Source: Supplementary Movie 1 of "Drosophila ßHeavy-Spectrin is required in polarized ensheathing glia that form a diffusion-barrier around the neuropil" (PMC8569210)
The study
The authors examine ensheathing glia, which lie between the neuropil (synapses and dendrites) and the cortex (neuronal cell bodies) of the fly central nervous system. They study the cells' organisation and test their function, including by genetically ablating them.

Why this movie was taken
It is the control for a dye injection assay; a companion movie shows larvae lacking ensheathing glia. The brain of a wandering third-instar larva (83E12-Gal4, UAS-CD8::GFP) was dissected, placed under halocarbon oil and injected, about 5 min after preparation, with 10 kDa Texas Red dextran into the neuropil of one hemisphere (the left in the paper's scheme). Green: membrane GFP in ensheathing glia. Magenta: dextran (colours inferred from the labels used). Single confocal view; printed clock in min:s, 00:00 to 25:11, 58 frames, about 26 s apart if evenly spaced. Scale bar probably 50 µm (value given for the matching figure stills).

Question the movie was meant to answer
How does the injected dye distribute over time, in particular in the neuropil and cortex of the hemisphere opposite the injection?

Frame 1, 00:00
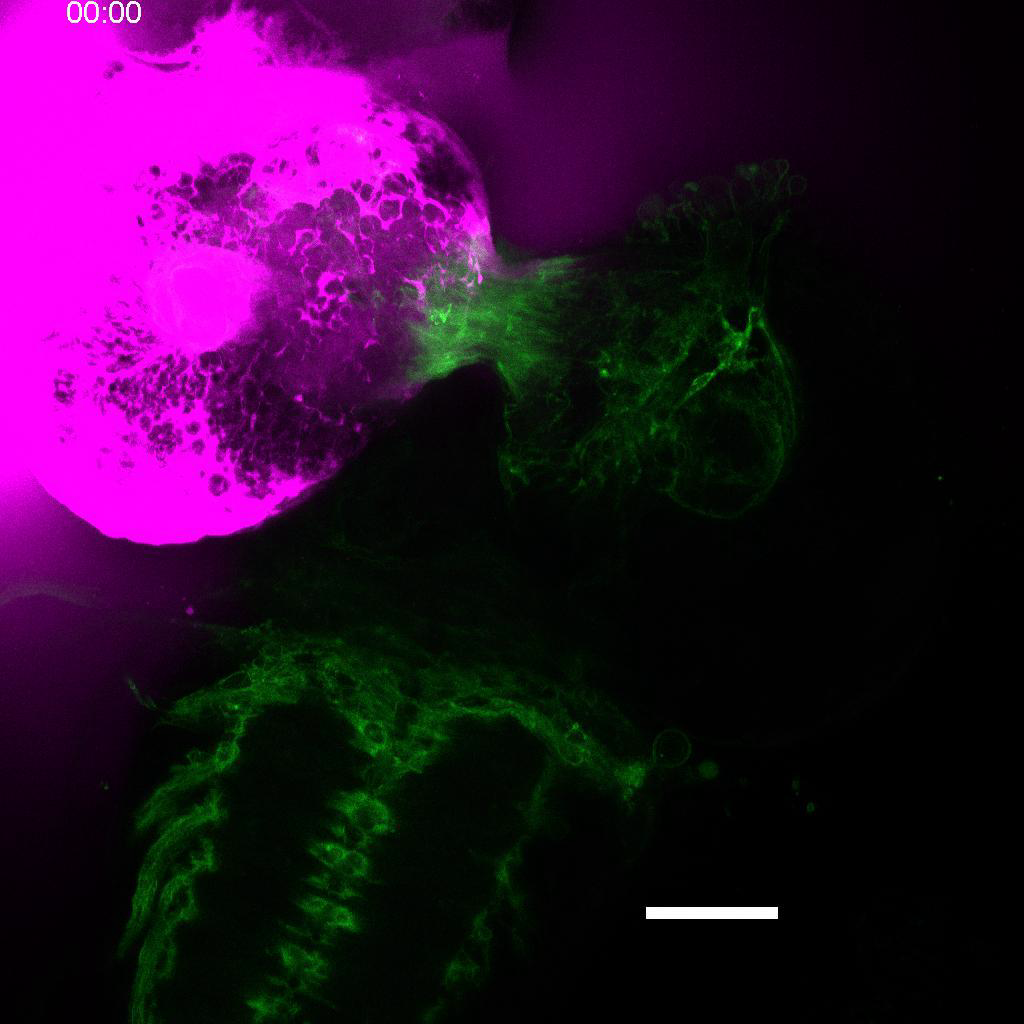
The larval central nervous system is filmed with its two brain lobes, the commissure joining them, and the ventral nerve cord. Neurons keep their cell bodies in an outer cortex and send neurites into an inner neuropil, where they synapse. CD8::GFP marks ensheathing glia, whose membranes follow the cord's neuropil borders and midline, run through the commissure and outline neuropil domains in the uninjected lobe. From other work, subperineurial glia seal the whole organ with septate junctions, and cortex glia wrap the neuronal cell bodies. The experiment asks whether ensheathing glia add an internal barrier. Dextran of 10 kDa should not cross intact membranes quickly, so it should spread mainly by diffusion through extracellular gaps, and commissural neuropil offers a route to the other lobe.

At the clock's start the injected lobe is already heavily loaded. Dextran fills narrow spaces around rounded, dye-excluding profiles, probably cortical cell bodies, so it is in this lobe's cortex as well as deeper tissue, perhaps pushed there by injection pressure or damage. Saturation prevents comparing amounts there. Dye thins sharply toward the commissure, and the opposite lobe and cord show essentially none. The faint haze outside the lobe may be leaked dye or glare. The opposite lobe therefore offers the cleaner test: which compartment dextran enters, and whether it stays there.

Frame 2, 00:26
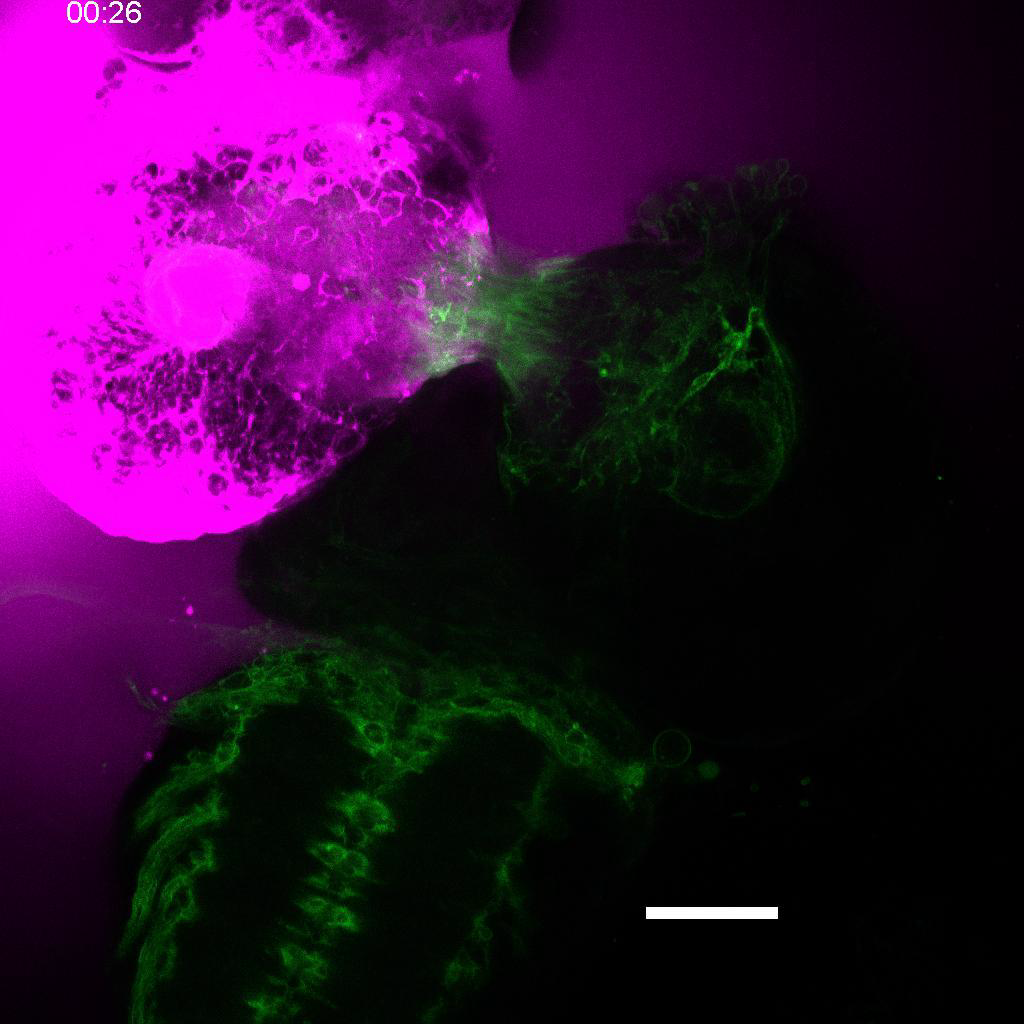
Dextran is spreading through the commissure and has just begun to enter the opposite lobe. In commissural tissue whose CD8::GFP pattern barely changes, dye roughly doubles in 26 s, and a very faint, diffuse signal appears among the medial ensheathing glial processes beyond the midline. The round domain and lateral cortex of that lobe still show essentially none. Extracellular diffusion of 10 kDa dextran through clefts between neurites is plausible over this distance, though residual injection pressure could contribute.

The injected lobe's medial tissue also brightens, and an even, fine-grained fill typical of neuropil replaces rounded cell profiles seen there before. The lobe has probably shifted relative to the focal plane, so neither this gain nor the dimming of its upper medial cortex can be read purely as dye movement.

Dye outside the brain has also increased, and the cord and the opposite lobe's upper edge now stand out as dark, sharp-edged shapes against it. This favours leaked dye over glare, probably from the injection wound, while the uninjured surface keeps it out, as expected of the subperineurial barrier.

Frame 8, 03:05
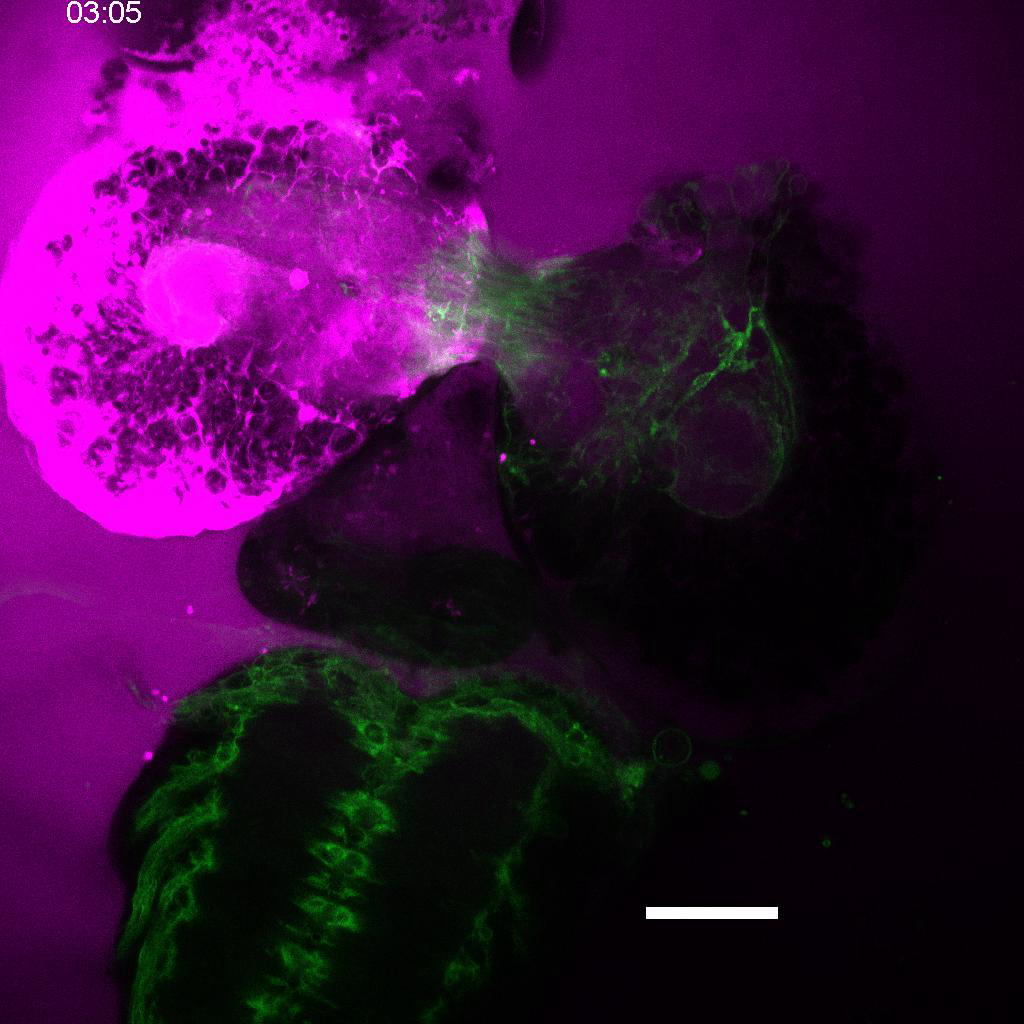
Dextran has crossed the commissure and is filling the opposite neuropil as a medial-to-lateral wave. By about 01:19 the medial neuropil carries a clear signal; the round domain outlined by ensheathing glia takes until about 03:05 to reach the same level, a lag of nearly two minutes over some 70 µm if the bar is 50 µm. Diffusion slowed by narrow clefts between neurites would give about this rate. The cortex just outside the glial outline stays nearly dark, so the dye is so far mainly in neuropil. The glial border may be limiting its exit, but the time is too short to show that it holds. A faint signal also enters the anterior neuropil of the cord, whose lateral cortex stays dark on the side away from the leak, so dye may be moving down the continuous neuropil.

Leaked dye meanwhile increases on both sides of the brain and begins to reach the opposite lobe's outer surface. That lobe's deeper cortex remains dark, so entry through the surface or out-of-focus glare explains the neuropil signal poorly. The tissue between lobes and cord brightens as much as the opposite neuropil and contains a few puncta, by an unclear route. In the injected lobe, the upper cortex loses dye, consistent with leakage, though changing cell profiles early in the interval suggest focus drift.

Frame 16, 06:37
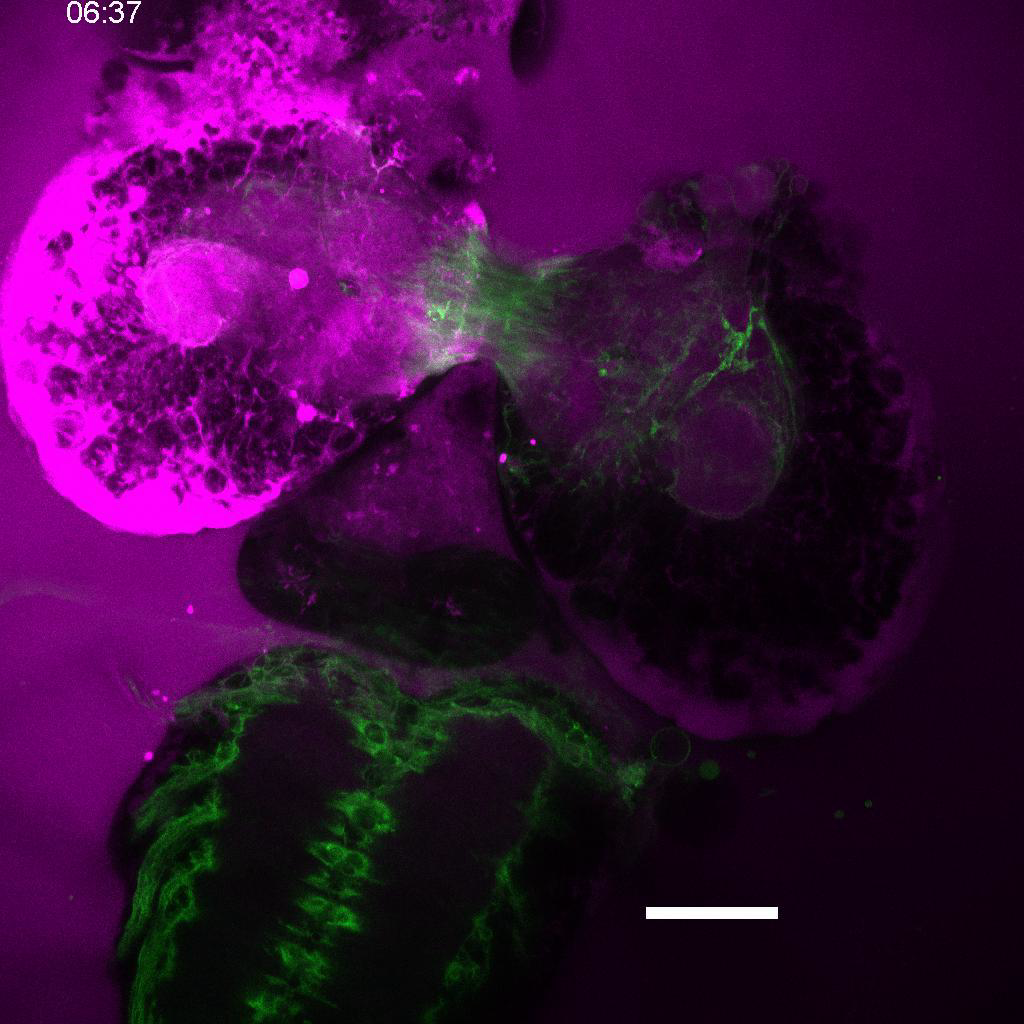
Dextran keeps filling the opposite lobe's neuropil: over these three and a half minutes the round domain outlined by ensheathing glia brightens by about 60% and the medial tissue by about a fifth, so the two become nearly even. The injected lobe's central domain and neighbouring neuropil dim gradually, as expected if dye is leaving by diffusion through the commissure and by leakage. The cortex bordering the opposite neuropil gains only a little, and the two compartments now differ more clearly, consistent with a glial border slowing the dye.

The cord is filling in the same way. Dye more than doubles in its anterior neuropil and thins toward the posterior, while the cortex on the side away from the leak, just outside the glial lining, stays nearly dark. This fits spread down the continuous neuropil.

A second front builds at the opposite lobe's outer margin. Dye forms a rim around the lateral and posterior surface, outside the dark cortical cells and outlining some of the outermost ones, and loads a small patch at the anterior edge more strongly. Because the cortex between rim and neuropil stays darker, this dye probably came around the lobe, in a fluid film or the superficial glial layer, rather than across the neuropil border. The surface therefore excludes dye less completely here.

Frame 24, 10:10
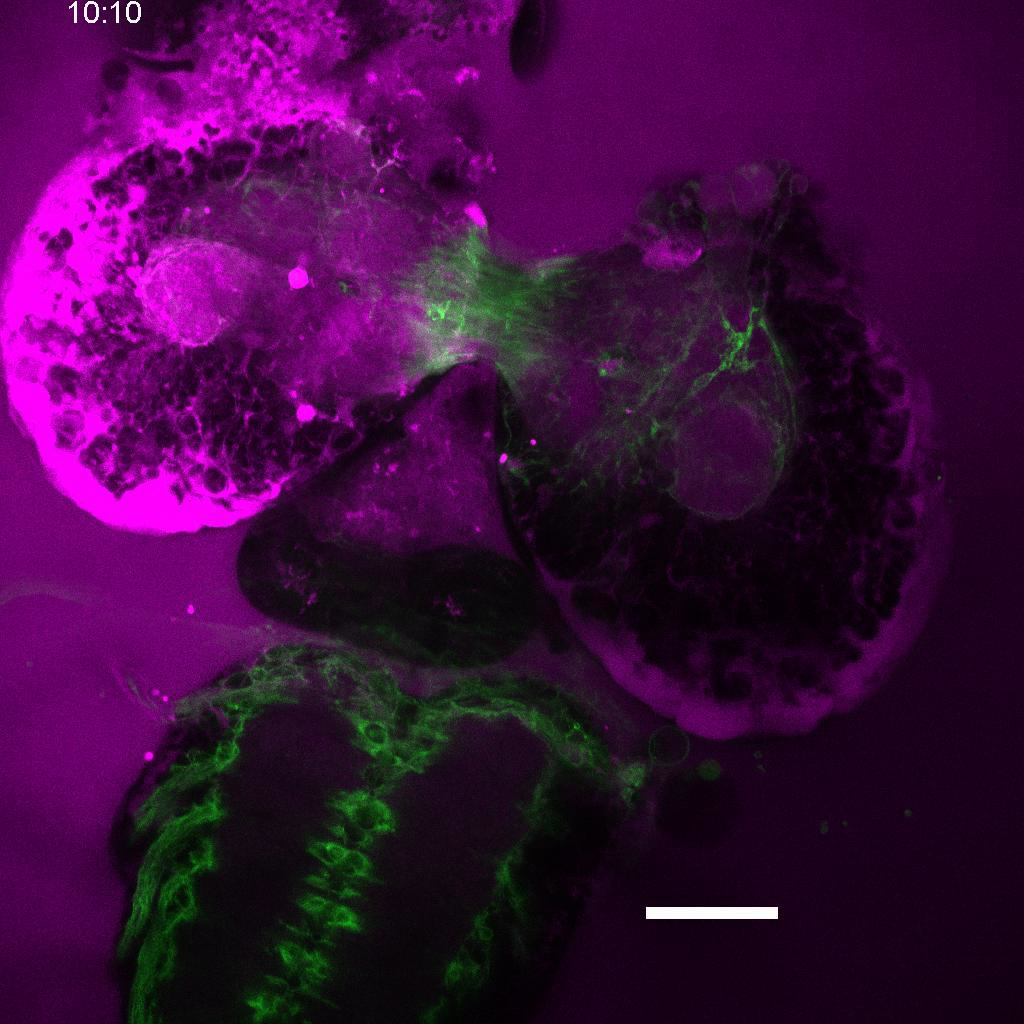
Exchange between the two neuropils is slowing. In the injected lobe, the central domain and the tissue toward the commissure keep losing dextran, while the opposite neuropil changes little and stays faintly, evenly filled. A shrinking concentration difference across the commissure would slow diffusion in this way; dye leaving the opposite neuropil as fast as it arrives, for example toward the cord, is another possibility. The round domain outlined by ensheathing glia still stands out from the darker cortex beside it, so several more minutes have not evened out the two compartments, as expected if the border restricts dye.

The outer front is now more active. The rim around the opposite lobe brightens by about half, particularly posteriorly, and dextran outlines more of the outermost cortical cells, with faint lines between some deeper ones. Dye is probably seeping inward through gaps between cortex glia and neuronal cell bodies. The strongest cortical signal remains at the surface, which favours this outside route, but the deeper lines could include leakage from neuropil.

The cord's neuropil also continues to gain dye and stays clearly brighter than the cortex on its far side. In the opposite lobe, two compact bodies load individually, one beside ensheathing glial processes in the neuropil and one in cortex near the round domain; they are probably damaged cells or cells taking up dextran.

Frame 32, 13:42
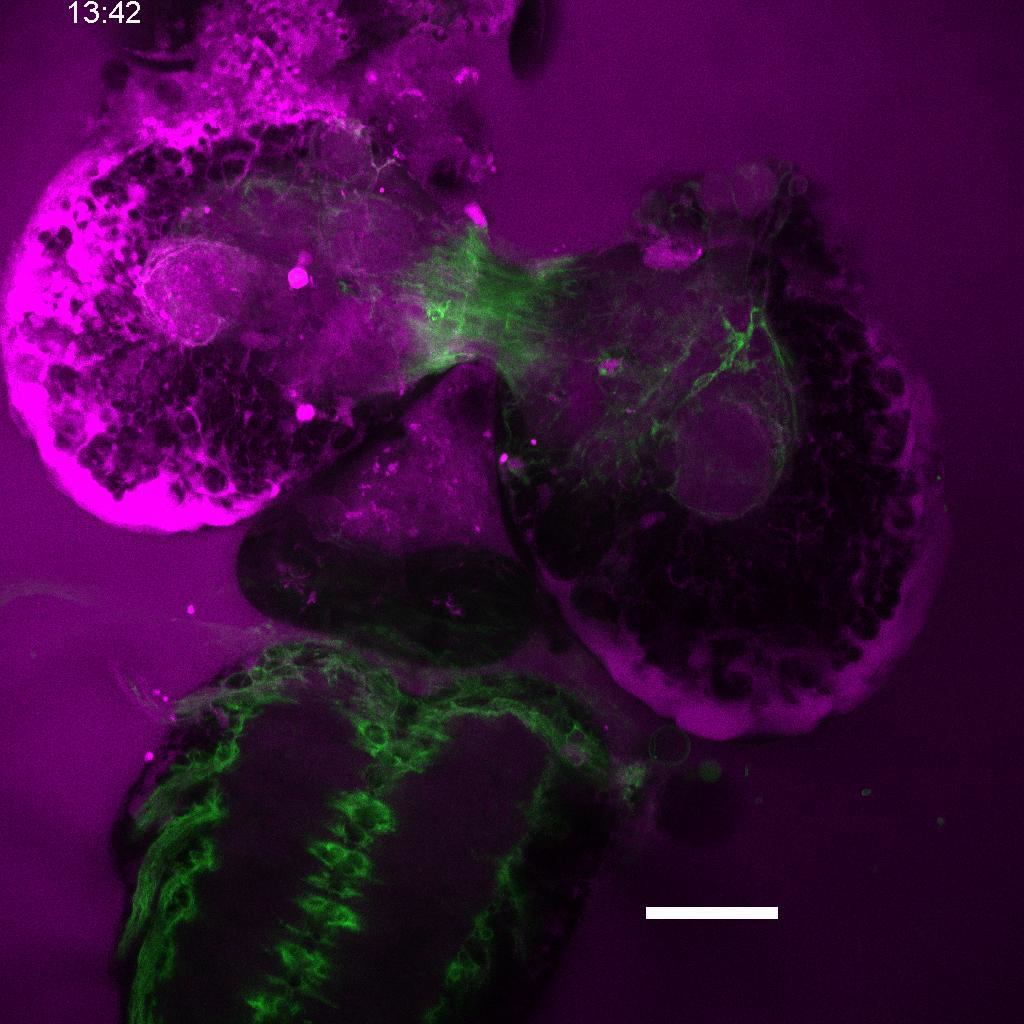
Redistribution has slowed almost to a standstill in the opposite lobe, but its compartments have not equalised. Dextran in the neuropil, including the round domain outlined by ensheathing glia, stays at about the same faint level, while most of the adjoining cortex has only about a third of it or less. That the step persists for another three and a half minutes suggests slow exchange across the border, although cortex glia packed tightly around the cell bodies could also leave little space for dye there.

The injected lobe offers a rough test in the other direction. Its central domain and medial neuropil continue to dim, although the outer cortex beside them is still saturated with dye in many places. If dye moved freely inward, this cortex should replenish the neuropil, so restricted exchange probably works both ways; bleaching and dye trapped in damaged tissue weaken the argument.

At the opposite lobe's surface, the rim brightens by about another fifth and outlines superficial cells a little more, without a clear advance inward. The anterior cord neuropil is levelling off, while parts farther back still gain dye; the cortex on the cord's far side stays much darker, a step like the one in the lobe.

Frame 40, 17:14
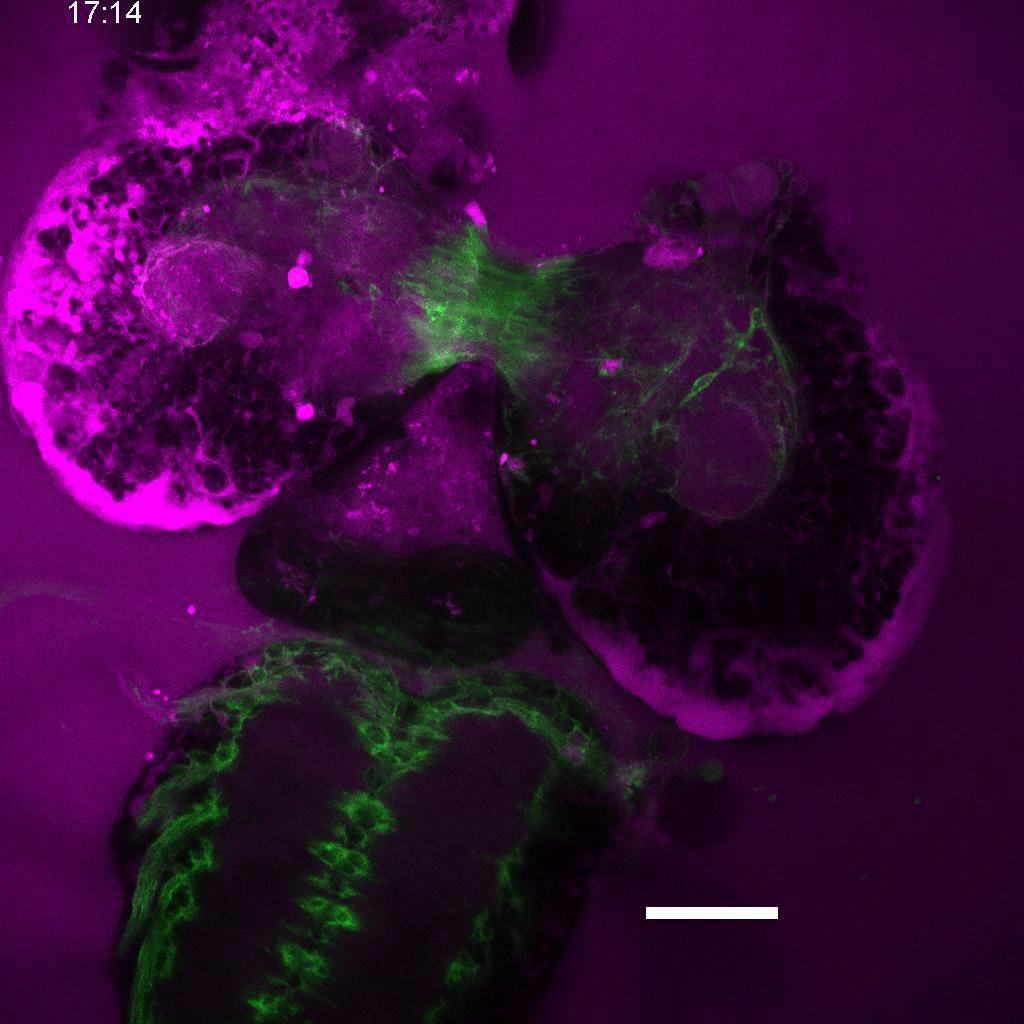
The opposite lobe keeps its two compartments: dextran stays faint and even in the neuropil, including the glia-outlined round domain, while most of the bordering cortex is still darker. Slight changes in which ensheathing glial processes are in focus make small brightness differences unreliable here.

The injected lobe goes on clearing dye from both compartments. Its central domain loses about 15% in these three and a half minutes and the medial neuropil roughly 10%, while some of the saturated lateral cortex fades and more dark cell profiles emerge. The cortex is probably losing dye mostly to the outside through the damaged surface, and the neuropil partly through the commissure, although focus drift could contribute. Bleaching explains the loss poorly, because the opposite rim in the same plane still brightens, unless fresh dye replenishes it. On average the central domain also remains brighter than the medial tissue beside it and the opposite neuropil, so dye has not equilibrated even along the neuropil route. Glial wrapping of that domain may slow its escape, but trapped or bound dye would look similar.

The opposite surface rim shows no clear inward advance. The cord's neuropil holds its dye and remains clearly brighter than the cortex on its far side.

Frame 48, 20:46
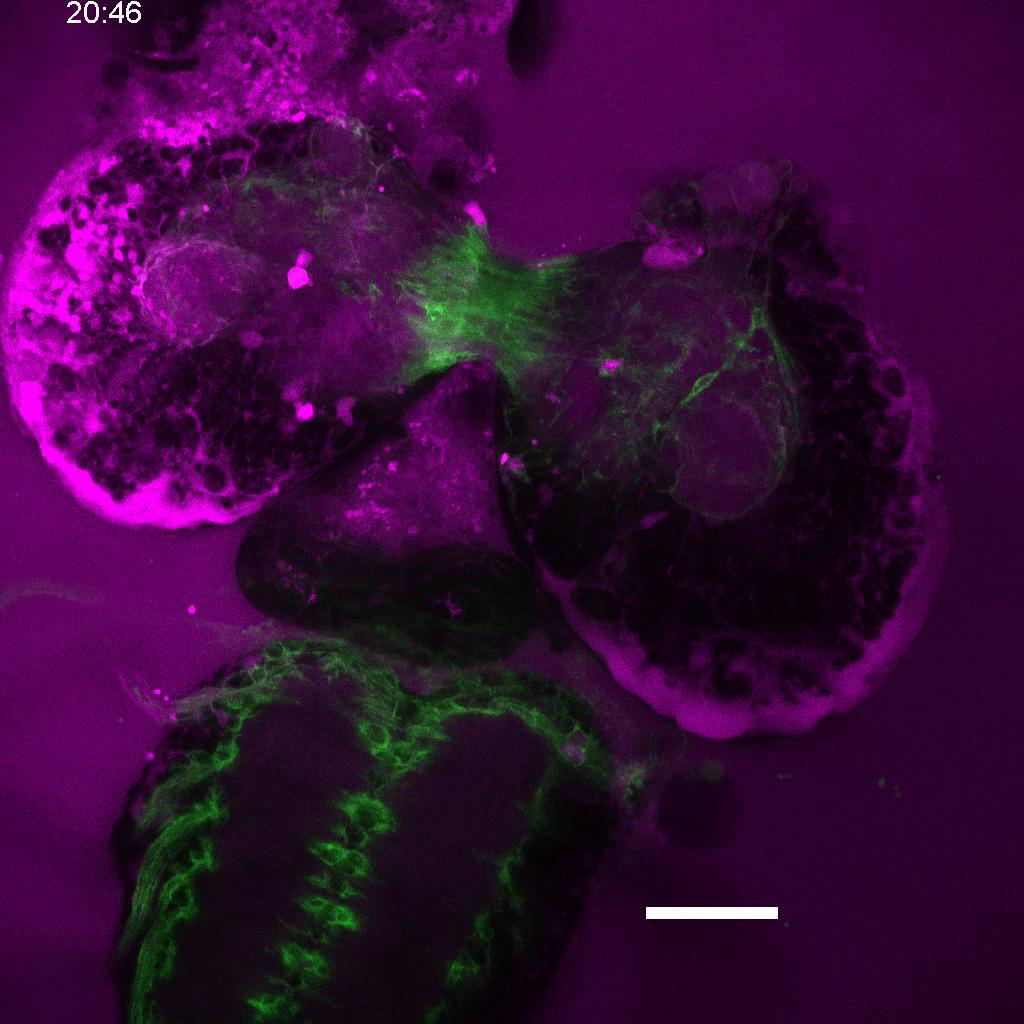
The opposite lobe holds nearly the same pattern for another three and a half minutes: dextran stays faint and even in the neuropil and the glia-outlined round domain, most of the bordering cortex stays darker, and the surface rim does not visibly advance inward. The neuropil loses at most a few percent and the cortex does not gain in return, so exchange across the ensheathing glial border is probably slow compared with the minutes dye needed to cross the commissure. Dense cortex glial wrapping remains an alternative explanation for the dark cortex.

The injected lobe still loses dye. Its central domain dims by about a tenth, and the lateral cortex thins slightly around dark cell bodies. The opposite rim, scanned equally often and not saturated, does not fade in parallel, so bleaching alone explains this loss poorly, unless fresh dye replenishes the rim. A few compact, cell-sized bodies stay intensely loaded, probably damaged cells that trapped dextran.

The cord's anterior neuropil holds steady and its more posterior neuropil still gains a little, while the cortex on its far side remains several times dimmer in front. The same step therefore persists at the cord's glial lining.

